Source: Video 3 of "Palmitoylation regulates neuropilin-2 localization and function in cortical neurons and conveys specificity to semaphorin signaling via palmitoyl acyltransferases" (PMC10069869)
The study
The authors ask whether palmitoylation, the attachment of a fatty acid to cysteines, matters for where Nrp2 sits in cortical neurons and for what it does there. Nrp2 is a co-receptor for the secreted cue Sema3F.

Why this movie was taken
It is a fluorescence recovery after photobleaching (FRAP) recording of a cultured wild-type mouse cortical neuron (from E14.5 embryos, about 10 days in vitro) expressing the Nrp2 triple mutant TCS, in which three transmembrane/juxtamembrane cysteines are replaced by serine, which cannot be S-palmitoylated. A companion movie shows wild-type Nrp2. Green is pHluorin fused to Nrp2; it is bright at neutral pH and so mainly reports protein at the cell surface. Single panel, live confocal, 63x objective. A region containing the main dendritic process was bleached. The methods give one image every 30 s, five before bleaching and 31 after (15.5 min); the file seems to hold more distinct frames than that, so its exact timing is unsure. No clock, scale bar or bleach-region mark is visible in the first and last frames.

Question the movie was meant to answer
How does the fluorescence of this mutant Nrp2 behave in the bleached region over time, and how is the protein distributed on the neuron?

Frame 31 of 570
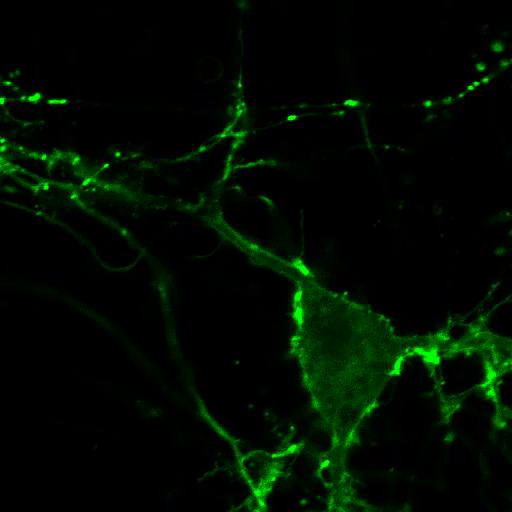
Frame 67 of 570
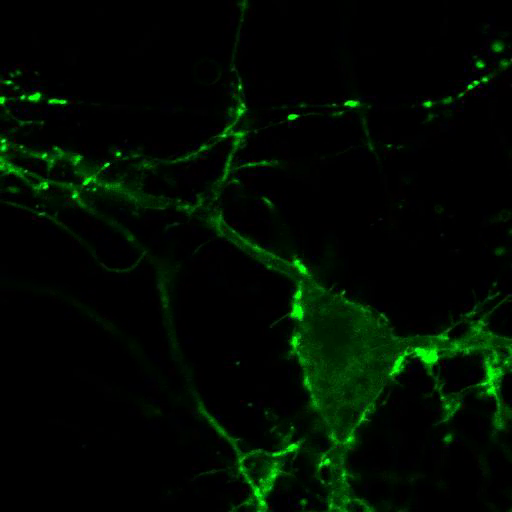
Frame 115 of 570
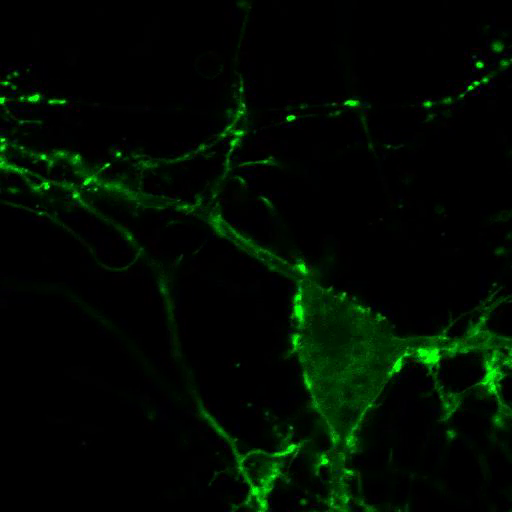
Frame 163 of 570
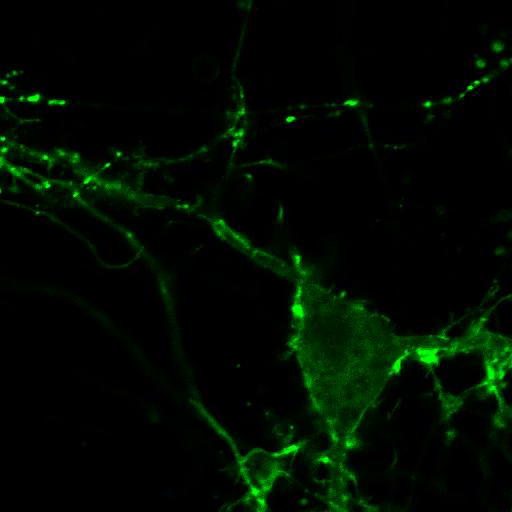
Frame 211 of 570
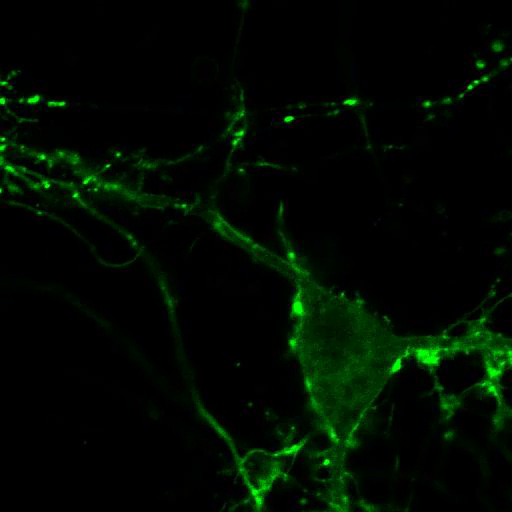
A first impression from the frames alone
Shaft film and beaded protrusions recover differently, so one plateau may hide two receptor pools. Seen: before the bleach the branches carry dense bright beads and clusters on a fainter shaft. Afterwards the shaft refills as a smooth film that merges with its neighbours without a border, while most beads stay missing. The notes put the dendrite beyond at about 49% of its pre-bleach signal and the neighbouring unbleached shaft at about 67%. The refilled dendrite is therefore at roughly three-quarters of the shaft's relative level, and the film may have nearly equilibrated. Inference: the apparent immobile fraction of the TCS mutant may sit mostly in protrusions or clusters, where a palmitoylation-independent mechanism such as a narrow neck, a scaffold or a ligand could retain it. Loss of the protrusions or a focus change could also explain the difference.

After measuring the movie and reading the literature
Most bright bleached clusters stay dark; membrane partly refills
In one bleached neuron carrying a palmitoylation-deficient neuropilin-2, the smooth shaft membrane regained about a third of its lost signal by 15 minutes, while 13 of the 15 brightest clusters in the stable part of the patch gained no contrast and one of the other two nearly refilled for a time.

Nrp2 on this dendrite appears as bright beads and as a fainter film on the shaft. The paper bleaches a patch containing both and plots one curve. The first reader proposed that the film refills and the beads do not. In this one cell that is partly right.

The tests that would settle it cannot be run on this file: there is no membrane marker, no z-stack and no lipid-anchored control. The comparison available, the wild-type movie, does not show the film/bead split.

The movie holds 95 distinct images. By eye, image 35 matches the paper's 15-min panel, so it covers about 44 min after the bleach.

In the stable part of the patch, 25 beads kept 0.21 of their contrast after the bleach, 0.17 at 15 min and 0.10 at 44 min. Corrected by 187 unbleached beads, recovery was 0.12 at 15 min, with an interval including zero. Shaft film recovered 0.33. Those intervals overlap, but beside each bead the film gained more in about 24 of 33 cases at 15 min, and within the shaft recovery was lower on beads than next to them.

Bead by bead the picture is less clean. Of 15 bright beads, 13 did not rise by 15 min; one nearly refilled at 10 min and faded again, and one reached about a third by 44 min. Of 10 dim beads, 7 rose. Dim pixels away from the shaft also recovered poorly, so location may add to the effect.

Did the beads simply wander off? Unbleached beads lose half their in-place contrast in 15 min, so an uncorrected reading exaggerates. The faint remains of the bleached beads fade no faster than unbleached ones, and the pattern persists equally well. This suggests they stayed and were not resupplied, but the residual signal is near the noise.

The film did not nearly equilibrate. The quoted branch-point and proximal-shaft percentages are unreliable, because those stretches move through the focal plane or measuring line.

In the wild-type cell neither 9 beads nor film recovered (both 0.06). One reading is that the mutation frees film and leaves clusters stuck, independent of these cysteines; with one cell per genotype I give it one in four. Both of my patch curves lie below the paper's means, so neither cell need be typical.

Bead neighbourhoods held 82% of the signal and 85% of the 15-min deficit, so a pooled plateau could depend on cluster content. Incomplete receptor exchange in spine heads is known for ASIC1a and AMPA receptors. New here is only the split for Nrp2-TCS in one cell; why the clusters stay dark is untested.

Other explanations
1. Beads lost, moved or out of focus: about 18%. For: unbleached beads lose half their in-place contrast by 15 min; the branch point and upper side branch leave focus. Against: loss is sharp and confined to the patch; equal persistence of residual contrast in and out.
2. Beads not continuous with the dendrite surface (debris, shed vesicles, another cell's boutons): about 12%. For: would give no recovery; other beaded neurites cross the field. Against: beads line this dendrite in Fig. 3E. Not testable here.
3. Location rather than bead identity: about 7%. For: many beads lie on thin side branches or off the shaft, where dim pixels also recover poorly. Against: the distance-from-bead trend holds within the shaft.
4. Optical mixing or selection bias: about 3%. Bead halo lowers apparent film recovery, so it works against the finding; the same selection on unbleached beads does not give the loss.
Sub-cases not separated: binding vs narrow neck; lateral diffusion vs exocytosis.

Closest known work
Nearest, opened: PMC7870742: pHluorin-hASIC1a and GluA2 in cortical neurons; spine heads regain only ~45% and ~24% at 30 min, dendritic segments bleached separately. Same: incomplete exchange in a clustered/protrusion pool. Differs: other proteins, identified spines, no palmitoylation mutant.
PMC10069869 (source, opened): same cell, pooled curve; no pool split.
PMC8143022 (opened): mobile and immobile SEP-GluA1 in spines in vivo.
PMC10799020 (opened): myc-NRP1 FRAP in COS7, mobile fraction lowered by crosslinking a partner.
PMC8783203 (opened): SEP-DAGLalpha shaft FRAP protocol.
Searches found no cluster-resolved FRAP of Nrp2. Left as new: only the bead-versus-film split for Nrp2-TCS, in one cell.

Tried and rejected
First bead count used a wrong mask (all beads counted as inside); redone. Fixed-line profiles of branch point and proximal shaft rejected because the dendrite moves. 'Max within 5 px' rejected as a recovery measure: film-only positions give 21-23 grey levels, the same size. Brightness bins over the whole patch did not separate film from beads cleanly; kept as evidence against. Raw bead loss without control rejected: unbleached beads fade too. Global drift and a sharpness jump at the bleach rejected. Late film values treated as upper bounds. WT paired test: film above bead in 89% of 9 at 15 min (p=0.012) but 67% at 44 min (p=0.07), with the grey-level gain at 15 min larger for beads (2.6 vs 1.1); not counted as a repeat.

